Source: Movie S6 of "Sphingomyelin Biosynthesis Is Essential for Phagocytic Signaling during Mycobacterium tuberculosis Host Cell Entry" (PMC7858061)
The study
The authors block sphingolipid production in phagocytic cells, with drugs or by gene knockout, and test how this affects uptake of mycobacteria and of zymosan A, yeast-derived particles used as a pathogen mimic. Sptlc2 is a subunit of serine palmitoyltransferase, the enzyme that starts sphingolipid synthesis.

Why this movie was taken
It follows the membrane lipid PI(4,5)P2 in live mouse RAW264.7 macrophages exposed to zymosan. Left panel, labelled WT: wild-type cell. Right panel, labelled Sptlc2: Sptlc2 knockout cell (the caption names only this one). Green is PH(PLCδ)-GFP, a transfected sensor that binds PI(4,5)P2; red is fluorescent zymosan particles, added at about 10 per cell. Confocal time-lapse, one image every 15 s; the printed clock runs from 0 to 540 s. Scale bar 5 µm.

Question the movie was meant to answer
Where is the PI(4,5)P2 sensor in the cell over time, in particular where particles touch it, and does this differ between the wild-type and the knockout cell?

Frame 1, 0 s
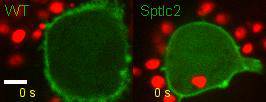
Macrophages take up zymosan when receptors such as Dectin-1 bind its β-glucan and drive actin to push a membrane cup around the particle. PI(4,5)P2, a lipid of the inner plasma membrane leaflet, supports that actin assembly. In other phagocytosis studies it rises briefly in the forming cup, then falls as PLCγ and PI3-kinase consume it, letting actin disassemble and the phagosome seal (PMC10399989). The movie asks whether a macrophage unable to start sphingolipid synthesis still organises PI(4,5)P2 this way.

At time zero both cells hold the sensor at the plasma membrane, but to different degrees. The wild-type cell concentrates it about 2.3-fold over a dark cytosol, in a cortex that is thick and uneven, probably ruffles and folds, except along the flank facing the particles, where it is thin. The knockout cell has a thinner, smoother rim only about 1.4-fold brighter than its cytosol, and one broad protrusion. That could mean less PI(4,5)P2 to bind, but higher sensor expression or fewer membrane folds would look similar, and this is one cell of each.

A small particle already abuts the wild-type cell at a sensor-rich corner, though no cup encloses it. Several particles lie at or near the knockout edge without cups. One lies sharp within its outline and displaces the cytosolic sensor, which drops to less than half its surrounding level there, so it is embedded in the cell at this depth and not simply above or below it. With no sensor rim, it is probably a phagosome made before filming and already stripped of PI(4,5)P2, although a deep pocket still open out of plane is possible.

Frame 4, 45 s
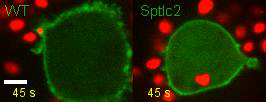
The wild-type macrophage begins reaching toward zymosan with PI(4,5)P2-bearing membrane. Between 15 and 30 s a sensor-lined projection about 3 µm long grows from a faint stub on the flank beside the second particle; by 45 s it has become shorter, thicker and curled. Extension this fast fits actin polymerisation pushing out a ruffle, though a fold moving into the focal plane would look similar. Meanwhile membrane at the corner extends around the smallest particle, whose signal now overlaps the sensor. This is probably an early cup, with PI(4,5)P2 present in its membrane; blur on so small a particle prevents judging enrichment or closure.

The knockout cell's surface is also mobile, but mostly not toward particles: its broad protrusion narrows, bends and ends as a rounded knob, while a bright patch on its lower margin fades. A small membrane stub facing one neighbouring particle, present since 0 s, is somewhat brighter in sensor than the ordinary rim, but it neither grows nor spreads, and no cup forms. The particle within the outline still lacks a rim.

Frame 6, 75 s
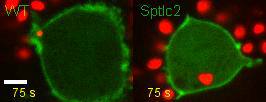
The wild-type macrophage gathers PI(4,5)P2-bearing membrane at the zymosan contact. By 60 s the curled projection has given way to a thick sensor-rich band along the flank, probably because the ruffle folded back. At 75 s this band bulges toward the second particle, which dims as it leaves focus, so its capture is uncertain. The smallest particle now sits behind sensor-bearing membrane that extends past it, and its overlap with the sensor has lessened. That fits a cup advancing and perhaps early PI(4,5)P2 loss around the particle, but focus drift could do the same and closure is not visible.

The knockout cell can also concentrate the sensor locally. New peaks rise from its upper and lower margins, and its knob draws out into a thin process. The membrane stub beside one particle brightens about 1.5-fold between 45 and 75 s, so PI(4,5)P2-bearing membrane does gather at this contact. Still, no cup spreads from it, and the particle within the outline remains rimless.

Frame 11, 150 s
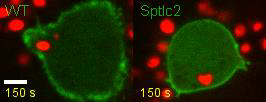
The wild-type macrophage internalises the smallest particle and starts on another. By 105 s the small particle lies, still sharp, nearly 3 µm further inward, with no sensor rim. That supports the earlier reading of advancing uptake, and suggests that this phagosome's membrane has lost PI(4,5)P2, probably as PLCγ and PI3-kinase consume it. From 120 s it dims, probably drifting out of focus.

Meanwhile the same corner pushes out as a broad lobe. The second particle persists as a faint blur at the lobe's tip through 105 and 120 s, overlaps the sensor there at 135 s, and is sharp inside the lobe by 150 s, with sensor-rich membrane on its outer side and below. This fits a cup closing behind it out of this plane, though sealing isn't resolved. The particle just below stays outside.

The knockout cell rounds up instead: its upper peak flattens, a brief thin process disappears and its knob's process shortens. The contact spot dims, flickers up at 135 s and dims again, without a cup; the rimless particle barely moves.

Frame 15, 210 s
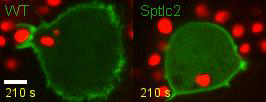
The wild-type macrophage builds a clear phagocytic cup, with PI(4,5)P2-rich membrane around a new particle. By 180 s the sensor gathers in a band across the lobe's tip; at 195 s the band cradles a particle, and by 210 s two sensor-lined arms reach about 3 µm along its sides. Sensor is strongest at the cup base, and the outer end is still open. Actin probably drives the arms, supported by local PI(4,5)P2, though overlapping membrane could also brighten the base.

The particle taken up before it now lies inside without a sensor rim from 165 s on, as the small one does. One cell thus holds PI(4,5)P2-rich membrane at a forming cup and none detectable around apparent phagosomes, as expected if the lipid is lost after engulfment.

The knockout cell gathers sensor in its knob, away from particles. Its earlier contact spot fades into the rim. The lower corner splays slightly against a particle, but no cup encloses it.

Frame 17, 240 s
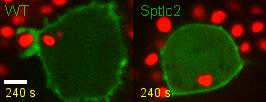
The wild-type macrophage keeps its PI(4,5)P2-rich cup but hasn't closed it. By 225 s the base has thickened into a broad band while the lower arm is thin and splayed. By 240 s that arm is thick again and the upper arm ends in a swollen tip. Such remodelling fits continued actin assembly in the cup, although arms tilting through the focal plane could look similar. The particle and cup base shift together toward the cell body, bringing the particle about 0.7 µm nearer the phagosome already inside, which suggests the cell is pulling its catch in, perhaps by actomyosin contraction, before sealing. The sensor stays at more than twice the ordinary rim here, whereas the two apparent phagosomes just inside remain rimless, so this open cup has not yet gone through the PI(4,5)P2 loss that they have.

The knockout cell draws in its surface: its sensor-rich knob collapses into a tapered corner by 225 s, a smaller peak on the margin beside it flattens, and the corner splayed against a particle retracts. No neighbouring zymosan gains a cup.

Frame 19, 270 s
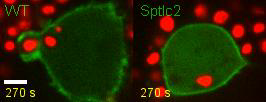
The wild-type macrophage now bends its cup around the particle and starts to lose PI(4,5)P2 at the base. The upper arm's swollen tip becomes a bright, curved edge that hooks over the particle's outer side by 255 s and is still there at 270 s. Meanwhile the band between particle and cell body narrows and, within 15 s, falls to about half its brightness by 270 s, though the lower arm and its root stay rich in sensor. PI(4,5)P2 loss can thus begin while the mouth is still open. Such base-first loss fits PLCγ and PI3-kinase consuming the lipid and actin clearing there while the rim keeps advancing, as reported in other phagocytes (PMC10399989), though a focus shift could also thin the base. The particle moves about 0.5 µm closer to the one inside, and both apparent phagosomes remain rimless.

The knockout cell draws its side corner into a sharper point, with a thin, even rim and still no cup. The particle within its outline stays rimless and hardly moves.

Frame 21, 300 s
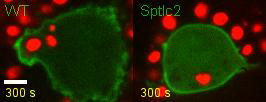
The wild-type macrophage now appears to close its cup and separate two membranes by their PI(4,5)P2. By 285 s the hooked upper arm has joined the lower one across the particle's outer side, about 90 s after the cup first cradled it, and the sensor at the base has fallen almost to the cytosolic level. By 300 s the particle sits inside the lobe without a rim, while the surface membrane beyond it, now separated from it by a gap, stays sensor-rich. This supports base-first loss and suggests that the lipid is cleared from the new phagosome but kept in the plasma membrane over it. Closure is seen in this plane only, so an opening above or below is possible. The smallest particle shifts about 1 µm toward the lobe, still rimless.

The knockout cell extends thin processes from its pointed corner, either filopodia or retraction fibres, and a small sensor spot brightens on the opposite margin near zymosan. From 285 s a faint, blurred patch of sensor also lies just outside its lower corner, below a blurred particle: probably a membrane process out of focus, which may already be reaching toward that particle. No cup is visible in this plane, and the particle within the outline stays rimless.

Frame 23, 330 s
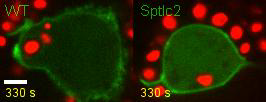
The wild-type macrophage now resets the surface over its newest phagosome and reaches out again. The particle stays inside the lobe without a sensor rim, which supports closure. Over it, the PI(4,5)P2-rich membrane thickens into a crescent by 315 s, then shrinks by 330 s to one compact patch, while the former lower arm thins to an ordinary rim. This fits the cup's actin-supported folds being reabsorbed. Meanwhile the lobe's upper shoulder gathers sensor and sends a thin process about 4 µm out between two outside particles, mostly within 15 s. It probably samples for new targets, but neither particle is cupped yet.

The knockout cell also shows a sensor-lined process, curving from its lower corner under a particle. Faint haze has lain there since 285 s, and the particle sharpens along with it at 330 s, so the process probably came into focus rather than newly grew. It means this cell can place PI(4,5)P2-bearing membrane beside zymosan, with sensor at the root almost twice the ordinary rim, though it doesn't enclose the particle. The earlier spot on this margin fades, and the particle within the outline stays rimless.

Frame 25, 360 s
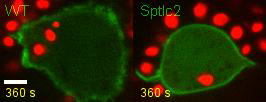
The wild-type macrophage draws in its surface and probably reels in two new targets. The thin process still lies between the two outside particles at 345 s, but by 360 s only a faint stub remains, and both particles have moved just over 1 µm toward the cell, almost all in those last 15 s. That fits adhesion to the process followed by actomyosin-driven retraction, though the lobe and cell edge shift the same way, so part is bulk movement. PI(4,5)P2 sensor now gathers in a new patch at the process's root, facing the particles, perhaps preparing a cup. The earlier compact patch persists, drawn out along the lobe's edge. Inside, the phagosomes move deeper by up to 2 µm; the middle one returns to focus, and all three stay rimless.

The knockout cell's process lengthens slightly and curls up beneath its particle as the particle shifts. This is its nearest approach to a cup, but it is one-sided. Sensor is brighter at its root than along the ordinary rim, by about 1.6- to 1.8-fold, and only slightly brighter along the arm, so enrichment is modest and partly could be overlapping membrane. Its opposite corner extends a sharp tail away from zymosan.

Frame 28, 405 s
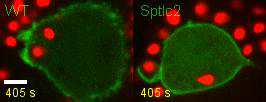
The wild-type macrophage gathers PI(4,5)P2 where it faces the two outside particles, but has not engulfed them. By 375 s its two patches join in a thick band along the lobe. By 405 s the process stub has become a broad, blunt, sensor-rich projection against the particles. This fits fresh actin assembly, perhaps a nascent cup, although ruffled membrane seen edge-on could look similar. The lower particle moves only about 0.5 µm closer, mostly by 375 s, so the pull has slowed, and a third particle comes into focus just above the pair. The smallest phagosome fades beneath the upper edge, probably leaving focus; the other two stay rimless.

The knockout cell's process deepens into a U beneath and outside its particle, so this is now cup-like. Sensor is about 1.5- to 1.9-fold above the ordinary rim at the root, but only about 1.3-fold along the arm; a gap remains, and after at least 75 s the top is open. Weak adhesion or poor actin drive could explain this: other Sptlc2-null phagocytes, dendritic cells, display less Dectin-1 and bind less zymosan (PMC4592247). A spike about 2 µm long appears on its upper margin at 390 s and shrinks by 405 s without capturing anything.

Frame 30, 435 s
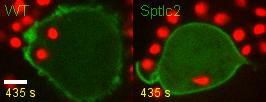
The wild-type macrophage keeps drawing its front inward, and outside zymosan comes with it. Over 30 s the lower of the two outside particles moves about 1 µm toward the cell and the upper one about half as far, while the apparent phagosomes move inward by about 1 µm. This looks like retraction of the whole lobe, with the nearest particle loosely tethered to it or carried along by fluid. The blunt projection compacts into a PI(4,5)P2-rich mound, and by 435 s the band below raises a small lip. The lower particle now faces a shallow notch between the two, perhaps a nascent cup, though nothing yet encloses it. Both phagosomes remain rimless.

The knockout cell extends its process up the outer side of its particle; the tip curls over by 420 s, then straightens, leaving the mouth open. Sensor stays about 1.6 times the ordinary rim at the broad root, so local enrichment is possible here, though folded membrane could look similar. The particle within its outline tapers and shifts about 1 µm, while the cell body moves only about 0.25 µm and neighbouring zymosan at most 0.5 µm. Movement of its own fits a particle held inside the cell; turning in place could account for part of it.

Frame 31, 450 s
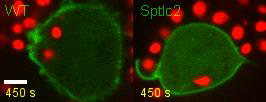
The wild-type macrophage keeps pulling its front inward, and its PI(4,5)P2-rich membrane becomes more sharply folded where it faces zymosan. The mound retracts about 1 µm in 15 s and turns ragged, and the notch between it and the lip below deepens opposite the lower outside particle. That particle follows by nearly as much but stays outside the notch; contraction bunching slack membrane could make such a notch without a cup. The third particle, above the pair, grows sharper and comes close to the mound. Inside, the lower phagosome moves inward about 1.5 µm, more than its neighbour, and dims as it leaves focus. It may be starting its own transport along the cytoskeleton. Both remain rimless.

The knockout cell's process draws up closer beneath its particle and the U becomes shallower. Its root becomes more compact but brighter, now about twice the ordinary rim, which strengthens the case for PI(4,5)P2 enrichment at this contact, though gathered membrane folds would add to it. The mouth stays open, and the particle within its outline remains rimless.

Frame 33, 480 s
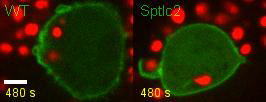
The wild-type macrophage pulls its front back into a smoother face without engulfing any outside particle. By 465 s the ragged mound and notch have become a thick PI(4,5)P2-rich band, so the notch was probably bunched membrane, not a committed cup. The front retracts roughly 2 µm; the lower particle follows by about 1.5 µm but stays separate, so any tether is loose. The original upper particle fades from focus by 480 s, and the larger third one now lies against the band, where the sensor is strong but no arms extend around it. A hollow, sensor-lined loop about 1 µm wide faces the lower particle by 480 s, holding no zymosan: a bleb, or a ruffle curling over fluid. The lower phagosome stops after 465 s, which weakens my suggestion of independent transport. Both phagosomes remain rimless.

The knockout cell's U tightens around its particle and its outer arm thickens by 480 s, with sensor lining the facing cell margin too and the root now over twice the ordinary rim, yet the top stays open. A thin sensor line now runs inward from the lower margin to the tapered end of the particle within its outline. This could be an infolding or tubule linking that particle to the surface, or a fold entering focus, so the pocket may not be fully sealed from outside.

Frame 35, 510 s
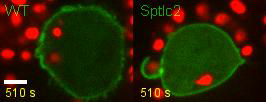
The wild-type macrophage relaxes its front and rounds up, spreading its PI(4,5)P2-rich folds back into an ordinary cortex. The thick band thins to a rim with one patch facing the third particle, which stays close to the front uncupped, and the empty loop sinks into a hazy bulge by 510 s. That fits a ruffle or bleb being reabsorbed. The lower outside particle drifts about 1 µm along the front in step with more distant zymosan, so fluid flow carries it now and may explain part of its earlier movement. The smallest phagosome sharpens at 495 s, then fades again, probably at the edge of focus; all three remain rimless.

The knockout cell still attempts its cup. The arm's tip bends inward over the particle, turning the U into a C, and the sensor at the root brightens into a compact spot about 2.5 times the ordinary rim, as strong relative to the rim as in the wild-type cup. Yet the mouth stays open at least 180 s after the process came into view, longer than the wild-type cup took to close. The particle in it dims steadily, so it is leaving this focal plane. The line toward the rimless particle disappears, favouring a passing fold over a stable infolding.

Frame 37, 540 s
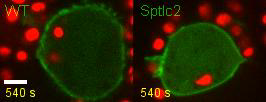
The knockout macrophage brings its cup nearest to closure, and then the cup wall vanishes from this plane. By 525 s the arm arches over the particle and meets the cell margin, forming an almost complete but faint ring; by 540 s the outer wall is gone, leaving a straight process about 4 µm long above the particle and ragged, sensor-rich membrane at its base. The particle, still outside the cell edge, has dimmed to about half its earlier brightness, so cup and particle are moving out of focus. The cup may have collapsed unsealed, or its wall may have tilted away, and this section cannot tell which. PI(4,5)P2 sensor persists at this base at more than twice the ordinary rim, whereas the wild-type cup cleared there before closing. Lipid turnover, or the actin disassembly it permits, may be faulty, or this cup may simply never have reached that stage. The knockout can thus build and enrich a cup; completing it may be the weak step.

The wild-type macrophage settles into a thinner, smoother cortex. Its patch facing the third particle fades and the lower particle drifts about 1 µm away, so neither is captured. The two visible phagosomes remain rimless. One cell of each type cannot establish a general difference.

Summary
Macrophages engulf zymosan by pushing actin-supported membrane around it. In other studies PI(4,5)P2 supports this assembly, and its later removal lets actin clear and the phagosome close (PMC10399989). The wild-type cell apparently internalised three particles through one corner: a small one by 105 s, another by about 165 s and a third by 300 s. Only the third showed the full sequence: a sensor-rich cup cradled it from 195 s, the base lost half its sensor between 255 and 270 s, the arms met by 285 s, and the particle then lay inside without a rim. The overlying surface kept its sensor. Later ruffles captured nothing, even where another particle lay against the front from 465 s, and the cortex became smoother by 540 s. The knockout cell captured no particle visibly. Brief sensor spots faded. A one-sided process, hazy from 285 s and in focus from 330 s, deepened into a U by 405 s and almost formed a ring at 525 s; its wall was gone at 540 s, by collapse or by leaving the focal plane. One particle within its outline stayed rimless and displaced the cytosolic sensor throughout, so it was embedded in the cell, probably taken up before filming.

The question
Partly. In the wild-type cell, the sensor lines the plasma membrane, concentrates in the cup at two to nearly three times the ordinary rim (210–225 s), disappears from its base (270–285 s) and is undetectable around apparent phagosomes (330 s), while neighbouring surface membrane retains it. In the knockout, it lines a smoother rim above a brighter cytosol (rim about 1.4 times cytosol, against 2.3 in the wild type at 0 s), and most nearby particles gain no lasting accumulation. Its single cup carries modest sensor along the arm, but the root rises from under twice the ordinary rim (330–435 s) to about 2.5 times (510–525 s), as strong relative to the rim as in the wild-type cup, and does not clear. The two cells therefore differ less in whether PI(4,5)P2 gathers at a particle than in how fast it gathers and whether it then leaves. One cell each, one focal plane and unmatched expression cannot show that Sptlc2 loss causes the difference.

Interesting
1. PI(4,5)P2 clears from the wild-type cup base before closure but remains, and even rises, at the knockout's unfinished cup. Sphingolipids may help couple lipid turnover to sealing. A weaker start is an alternative: Sptlc2-null dendritic cells display less Dectin-1, bind less zymosan and form abnormal cups (PMC4592247). In the companion PH(AKT)-GFP movie a knockout cell also curled a process along a particle for about a minute and withdrew it, leaving the particle outside. Moderate confidence in the wild-type order, low in the mechanism, since the knockout cup was never seen to seal. Test: fast volumetric imaging with actin and PI(3,4,5)P3 or diacylglycerol sensors, many cells, and sphingolipid add-back.

2. All three wild-type uptakes used one corner. Earlier uptake may prime a site, or particles may simply have clustered there. High confidence in the location, low in priming; a particle resting later against the same front was not taken up. Test: present particles at chosen sites with optical tweezers before and after a first uptake.

3. The knockout has a smoother cortex and more cytosolic sensor, suggesting less PI(4,5)P2, fewer folds or higher expression. The appearance is clear, the cause is not. Test: compare expression-matched cells with a general membrane marker, measure PI(4,5)P2 biochemically, and image surface folds by electron microscopy.

